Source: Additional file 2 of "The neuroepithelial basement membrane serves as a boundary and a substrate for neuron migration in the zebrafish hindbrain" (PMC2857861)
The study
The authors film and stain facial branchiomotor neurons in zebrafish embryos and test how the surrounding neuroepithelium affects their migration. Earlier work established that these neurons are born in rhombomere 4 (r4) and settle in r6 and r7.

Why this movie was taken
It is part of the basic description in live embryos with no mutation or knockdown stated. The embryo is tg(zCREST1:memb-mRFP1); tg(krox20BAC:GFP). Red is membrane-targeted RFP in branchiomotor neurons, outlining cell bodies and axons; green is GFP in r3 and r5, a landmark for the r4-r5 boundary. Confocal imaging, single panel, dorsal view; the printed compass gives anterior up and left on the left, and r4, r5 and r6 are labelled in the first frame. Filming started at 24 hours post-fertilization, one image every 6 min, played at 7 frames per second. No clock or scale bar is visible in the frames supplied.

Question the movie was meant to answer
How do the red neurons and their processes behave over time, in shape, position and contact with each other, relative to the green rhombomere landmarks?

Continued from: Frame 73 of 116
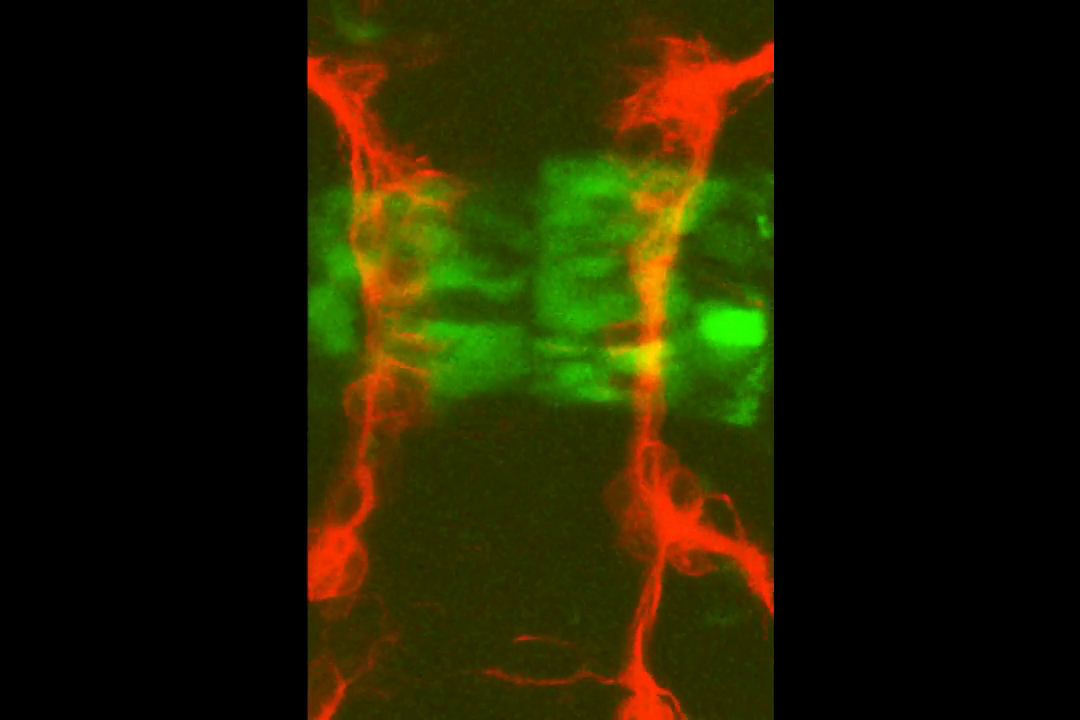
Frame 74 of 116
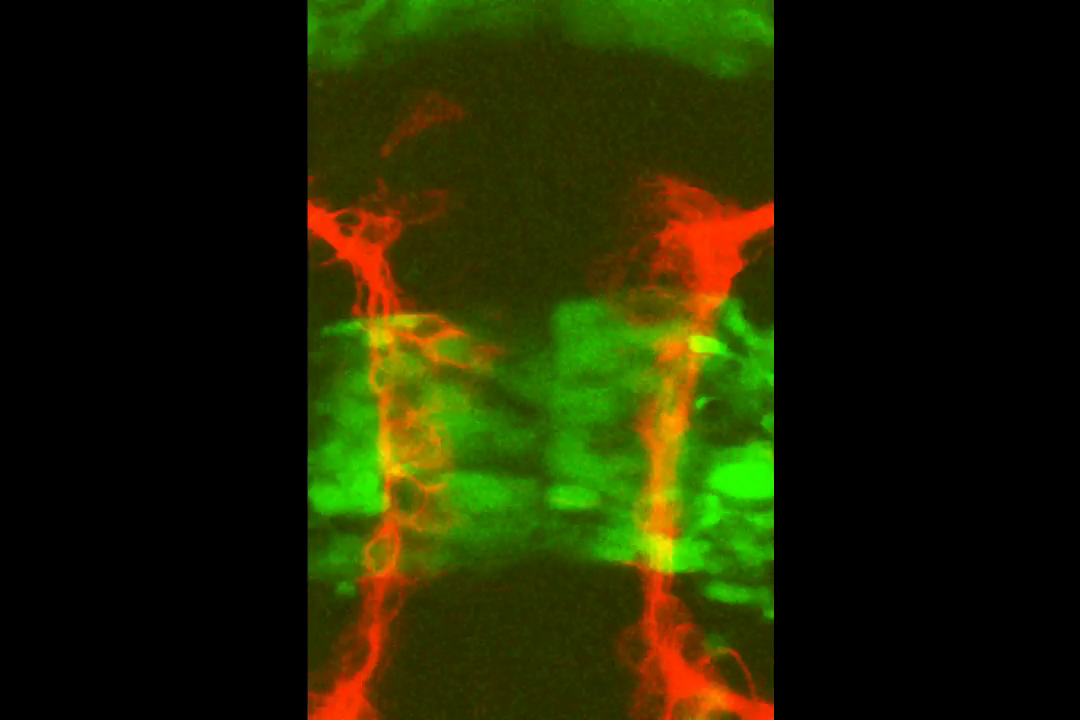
The whole field shifts together with the r5 borders, and r3 comes into view, so the embryo was re-centred and probably refocused; little of this change is migration. r4 now appears as the GFP-free band between r3 and r5, with the thick axon bundles still leaving it laterally on both sides.

The new view shows the left followers better. Beside the axon, membrane-RFP forms closed, touching outlines through r5, including a ring at its posterior border. My earlier reading of the regular medial processes as gripping or probing now looks too strong, since many were probably cell borders. A GFP-poor outline in posterior r5 fits an r4-born body, whereas one near the anterior border contains GFP signal and may surround or overlie epithelium. The left bundle resolves into several strands in r4, supporting axons added cell by cell.

On the right, membrane still encloses a dark oval at the r4-r5 border, probably a neuron poised to enter. Isolated faint membrane in anterior left r4 may be a later-born neuron.

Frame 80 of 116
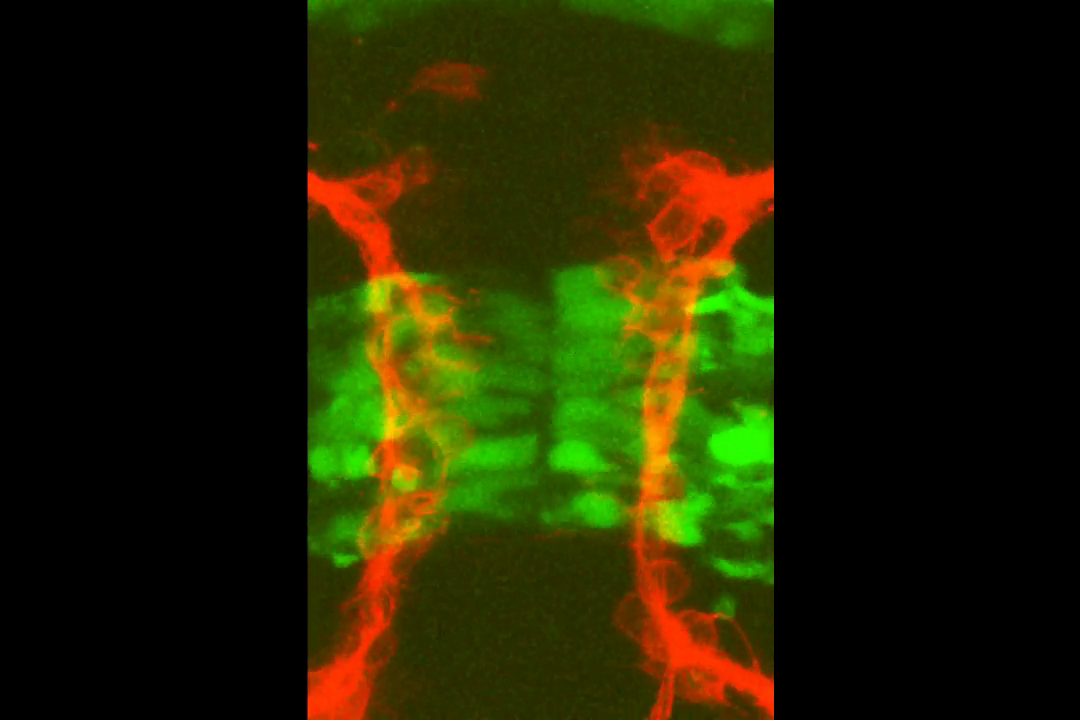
On both sides, another set of neurons is being drawn onto the axon tracts and carried through r5. On the right, the membrane-RFP loop straddling the r4-r5 border gave way within about 20 minutes to several touching outlines in anterior r5, fringed with medial processes that then mostly shortened against the bundle. Over the same period the bundle split into two edges joined by cross-lines, as if cell bodies were moving between axons rather than only along their medial side. This supports renewed entry from r4, although refocusing may sharpen some borders.

Behind them, the r4 group opened gaps crossed by strands, and one rounded outline now tapers toward r5, probably the next neuron to leave.

On the left, a mid-r5 ring sharpened, opened and gave way to looping outlines crowding posterior r5, consistent with posterior movement, though identity cannot be followed throughout. The isolated left r4 neuron compacted medially, leaving a thin, beaded process whose far end held its place.

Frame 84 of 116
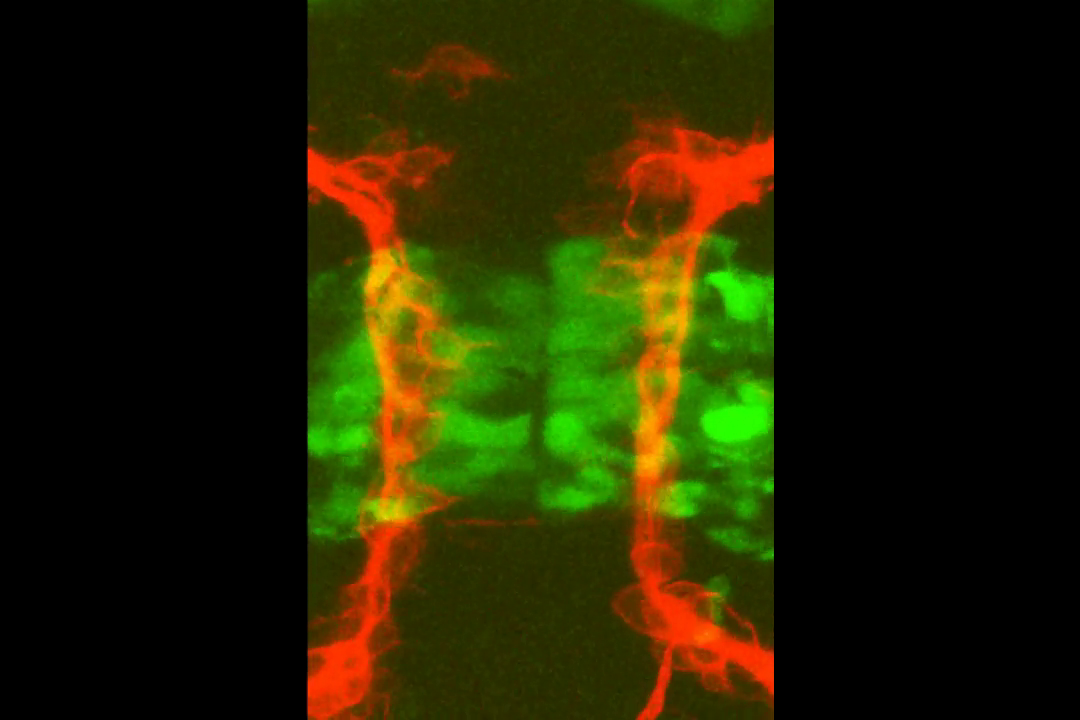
The right-hand r4 neuron that looked ready to leave has backed off. Its tapered outline rounded up within 6 minutes, then was drawn anteriorly onto the thick axon bundle. A thin, curved process now reaches back toward r5, so my reading of it as the next to depart was premature. A body retreating while membrane stays extended or re-extends would fit, though overlapping cells may contribute.

In right anterior r5, a medial loop collapsed into short processes against the axons, which spread around an oval farther back. That oval may be a cell body between axons.

On the left, the open mid-r5 outline became compact beside the axon without clear net advance relative to the r5 borders, suggesting that migration includes pauses for reshaping. At the posterior border, a pointed protrusion grew medially. A separate thin process along the r5-r6 boundary became clearer, perhaps partly through focus.

The isolated r4 neuron put out a new medial point and short branches while keeping its lateral process, so it is still exploring.

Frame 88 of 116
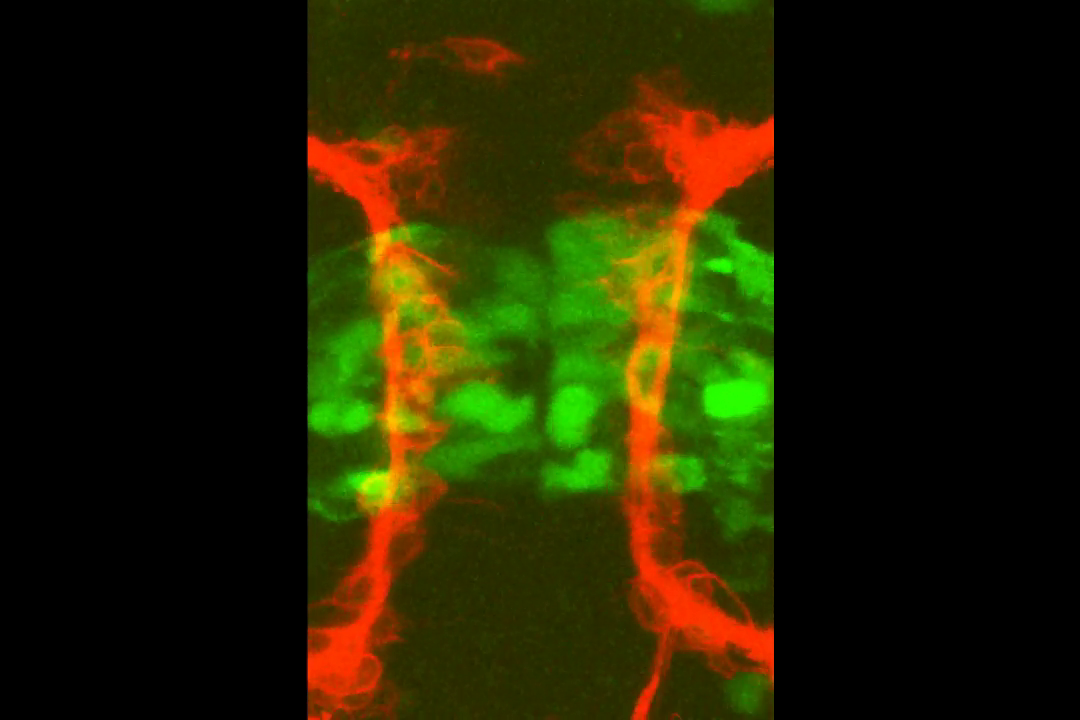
The right-hand neurons are still reshaping faster than they move. In r4, the curved process shortened to a stub within about 12 minutes, briefly leaving a separate bit of membrane at the r5 border, while the body rounded against the axon bundle. The retreat was therefore real. The group has since spread toward the midline again as faint, touching outlines.

In anterior r5, two medial processes joined into a pointed loop, rounded out, then collapsed within 6 minutes into short spikes against the axons. The loop enclosed GFP-labelled tissue, so it was probably a broad protrusion around or over epithelium rather than a whole cell body. Farther back, the oval between axons widened but barely advanced relative to the r5 borders; it too contains GFP signal, so my cell-body reading is less secure.

On the left, compact outlines crowd mid-r5, while the protrusion at the posterior border became shorter and blunter. The isolated r4 neuron lost its short branches and became spindle-shaped, its lateral process thinning, perhaps as membrane was drawn into a medially shifting body.

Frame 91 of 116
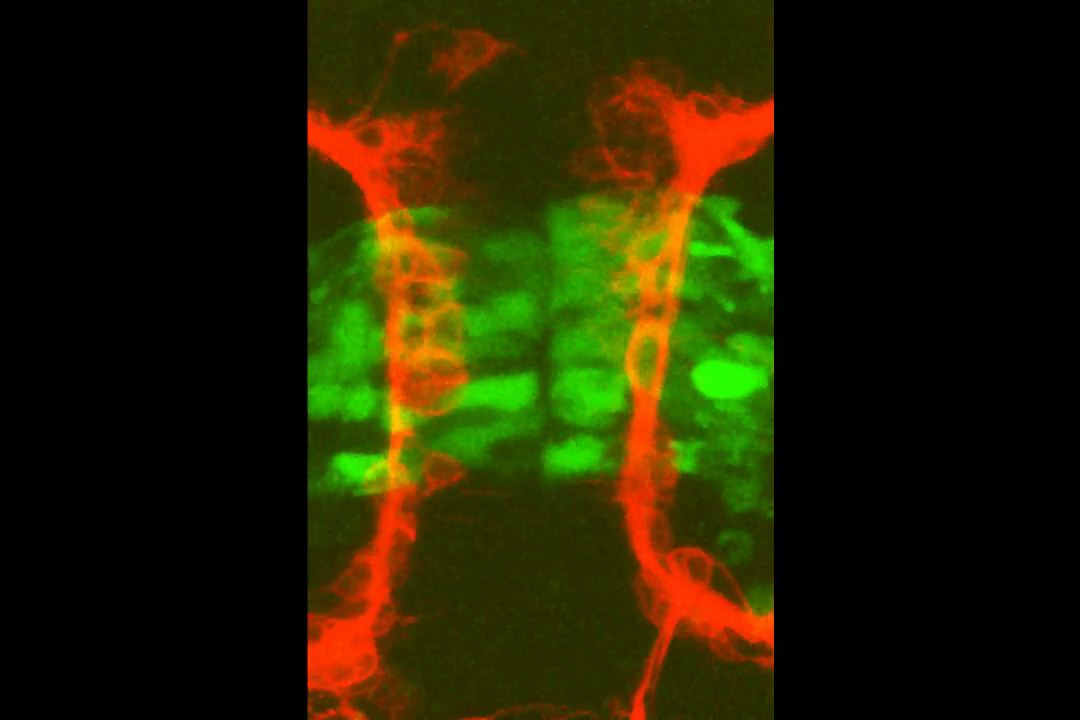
The left-hand neurons are packing together in r5 more than advancing. Within 18 minutes their spiky medial processes gave way to smooth, closed, touching outlines, stacked partly two abreast beside the axon. The group's posterior edge rounded up, leaving almost bare axon between it and the r5-r6 border, where a triangular outline now sits slightly medial to the tract. The group may be pausing as a contacting cluster, with that cell a leader or a straggler.

The isolated r4 neuron's thin process can now be traced from its bright bead to the left axon bundle. It is therefore probably an axon that reached the exit route, though a faint trace earlier means focus may have revealed it. Its body broadened posteriorly, perhaps a first turn toward r5.

In right r4, a ring beside the bundle widened steadily, then opened into a larger arch, so membrane there is still spreading. In anterior r5, medial spikes shortened into compact outlines between axons, while the oval farther back again held its place.

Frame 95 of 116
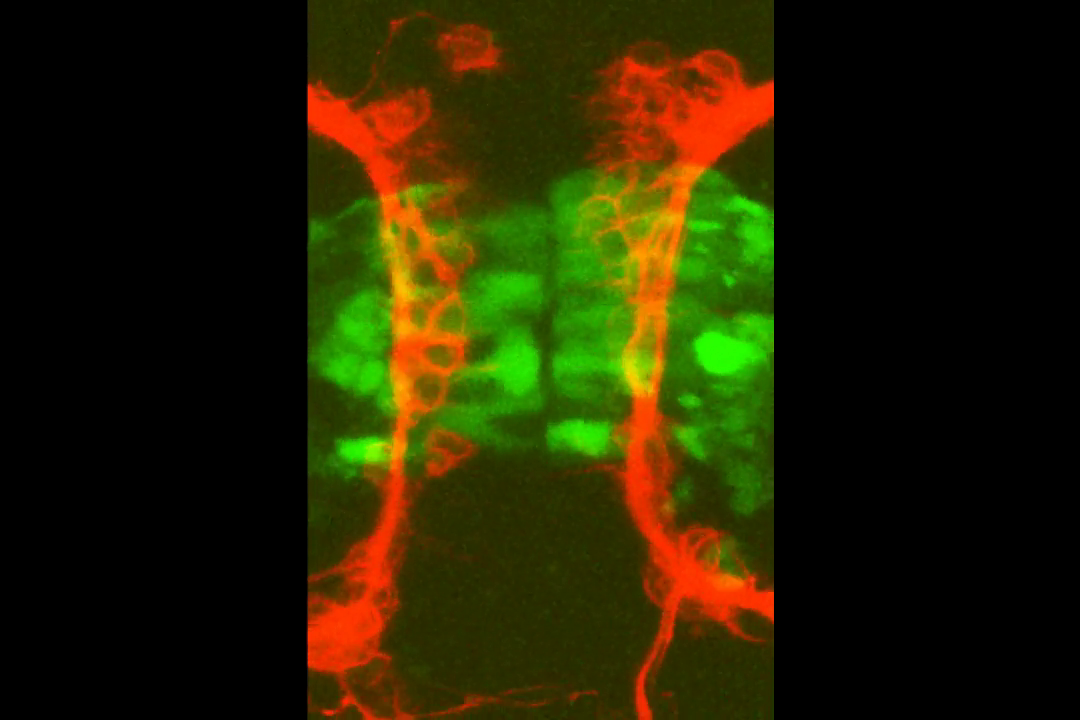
The neurons in r5 have resumed a slow posterior advance while continuing to reshape. Judged against the r5-r6 border, because the field drifted anteriorly, the left cluster closed part of the bare-axon gap over 24 minutes. Its rear-facing edge became jagged about 6 minutes before the end, then resolved into closed, touching outlines, as if cells briefly loosened and re-packed while moving. The triangular outline stayed at the border, so it now looks more like a slow cell than a leader.

On the right, the oval between axons moved posteriorly past the bright GFP-labelled cell and narrowed. This revives the cell-body reading, with its GFP probably from overlapping epithelium, and shows that its earlier near-standstill was temporary. Farther back, faint outlines on the lateral side of the right tract now run from posterior r5 into anterior r6, so right-hand followers are probably leaving r5, although sharper focus contributes.

In right r4, the arch broke into several rounded outlines, and a membrane network spread medially in anterior r5, probably followers probing or entering.

The isolated r4 neuron put out a short lateral process, squared off, then rounded up while keeping its axon, so its possible turn toward r5 was not sustained.

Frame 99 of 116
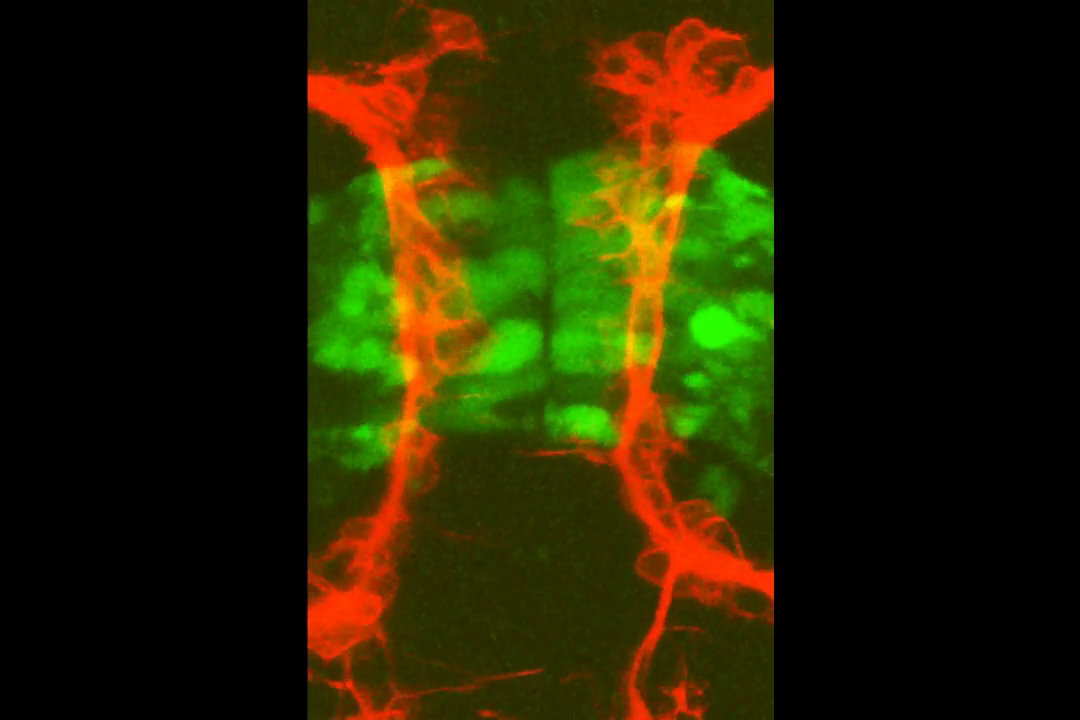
The left-hand straggler has rejoined the axon tract and entered r6. Within about 12 minutes, its triangular body drew laterally from the r5-r6 border onto the axon, then rounded into a closed outline just past the GFP edge. A neuron can therefore sit apart from the tract and reattach; one that keeps contact through a fine process could pull itself back, though no such link is clear.

The left r5 cluster stopped advancing relative to the r5 borders. Its closed outlines opened into irregular membrane, and its hindmost cell spread medially against the GFP-labelled epithelium. On the right, the oval between axons also paused. Ahead of it, however, the outlines lateral to the tract sharpened into a continuous chain from the r5-r6 border to the r6 cluster, so right-hand followers now occupy anterior r6 in contact with one another and with the axons.

At the right r5-r6 border, a neuron extended a medial process within 6 minutes. It then kept its length while its base thickened, as if the protrusion had stabilised.

In left r4, the isolated neuron developed a broader link toward the neurons beside the axon bundle, possibly contact that precedes its inclusion, although overlap could mimic this.

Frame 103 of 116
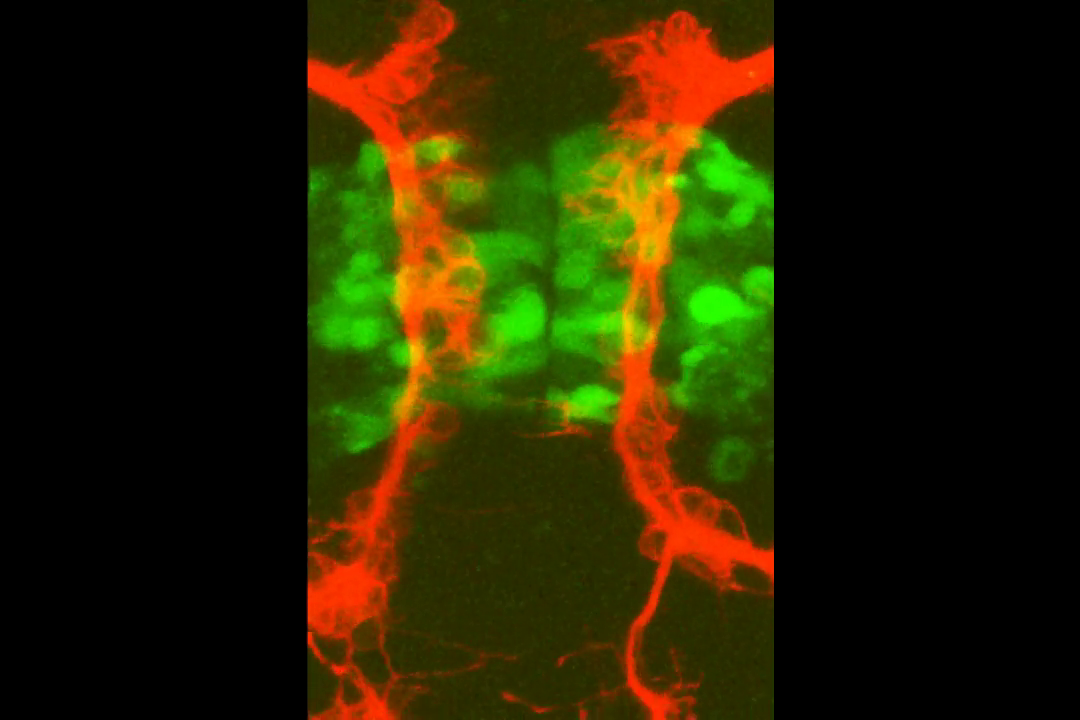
The neurons are drawing their bodies back onto the axon tracts, while posterior progress stays slow. In right r4, rounded outlines collapsed within about 12 minutes into a dense mass against the bundle, its medial edge still spiky. In right anterior r5, medial processes fanned out, then the posterior ones shortened as a compact outline formed among the axons. This is probably a follower consolidating its grip. Judged against the drifting r5 borders, the oval farther back remained paused.

On the left, the hindmost r5 cell reached around its GFP-labelled neighbour for about 18 minutes, then withdrew, leaving the cluster slightly closer to r6. The isolated r4 neuron's link shortened and thickened as its body approached the bundle, supporting its inclusion.

The medial process at the right r5-r6 border lost its visible connection to the axon, leaving branched membrane nearer the midline. My stabilisation reading was therefore premature: it may have detached, thinned beyond detection, or belonged to another cell.

Farther back, the posterior right-hand neurons pushed a fringed process forward beside the strand that links them to the r6 group, then drew most of it back within about 12 minutes. Such reversal suggests growth-cone-like searching.

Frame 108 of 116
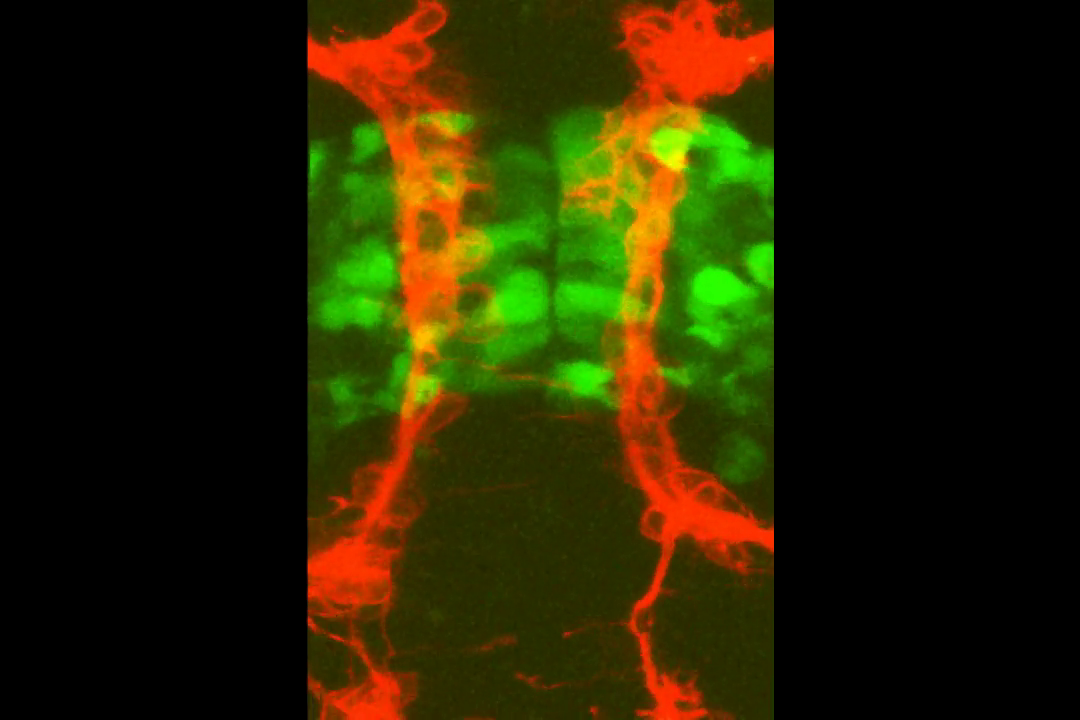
The left r5 neurons are consolidating on the axon tract rather than advancing. Over 30 minutes their open, irregular outlines packed into a dense, almost straight-sided column, while its posterior edge drew back slightly from the r5-r6 border, giving up the little ground it had just gained. At least two rounded outlines stay on its medial side. Stronger adhesion to axons and neighbours could draw bodies in this way. The former straggler re-extended within about 6 minutes, going from round to a spindle lying along the axon with its tip pointing anteromedially, so rejoining the tract did not end its reshaping.

A fine process now runs from the left axon in posterior r5 across the midline, ending near the GFP-labelled cell beside the right tract. Part of the branched membrane there may therefore belong to a left-side cell, although a second, fainter process still lies along the r5-r6 border on the right, where the earlier one arose.

Right r4 neurons drew back their medial fan, while those in anterior r5 kept probing toward the midline. There, a GFP-labelled cell became large and bright over the bundle within 6 minutes, perhaps rounding, although a focus change could reveal it.

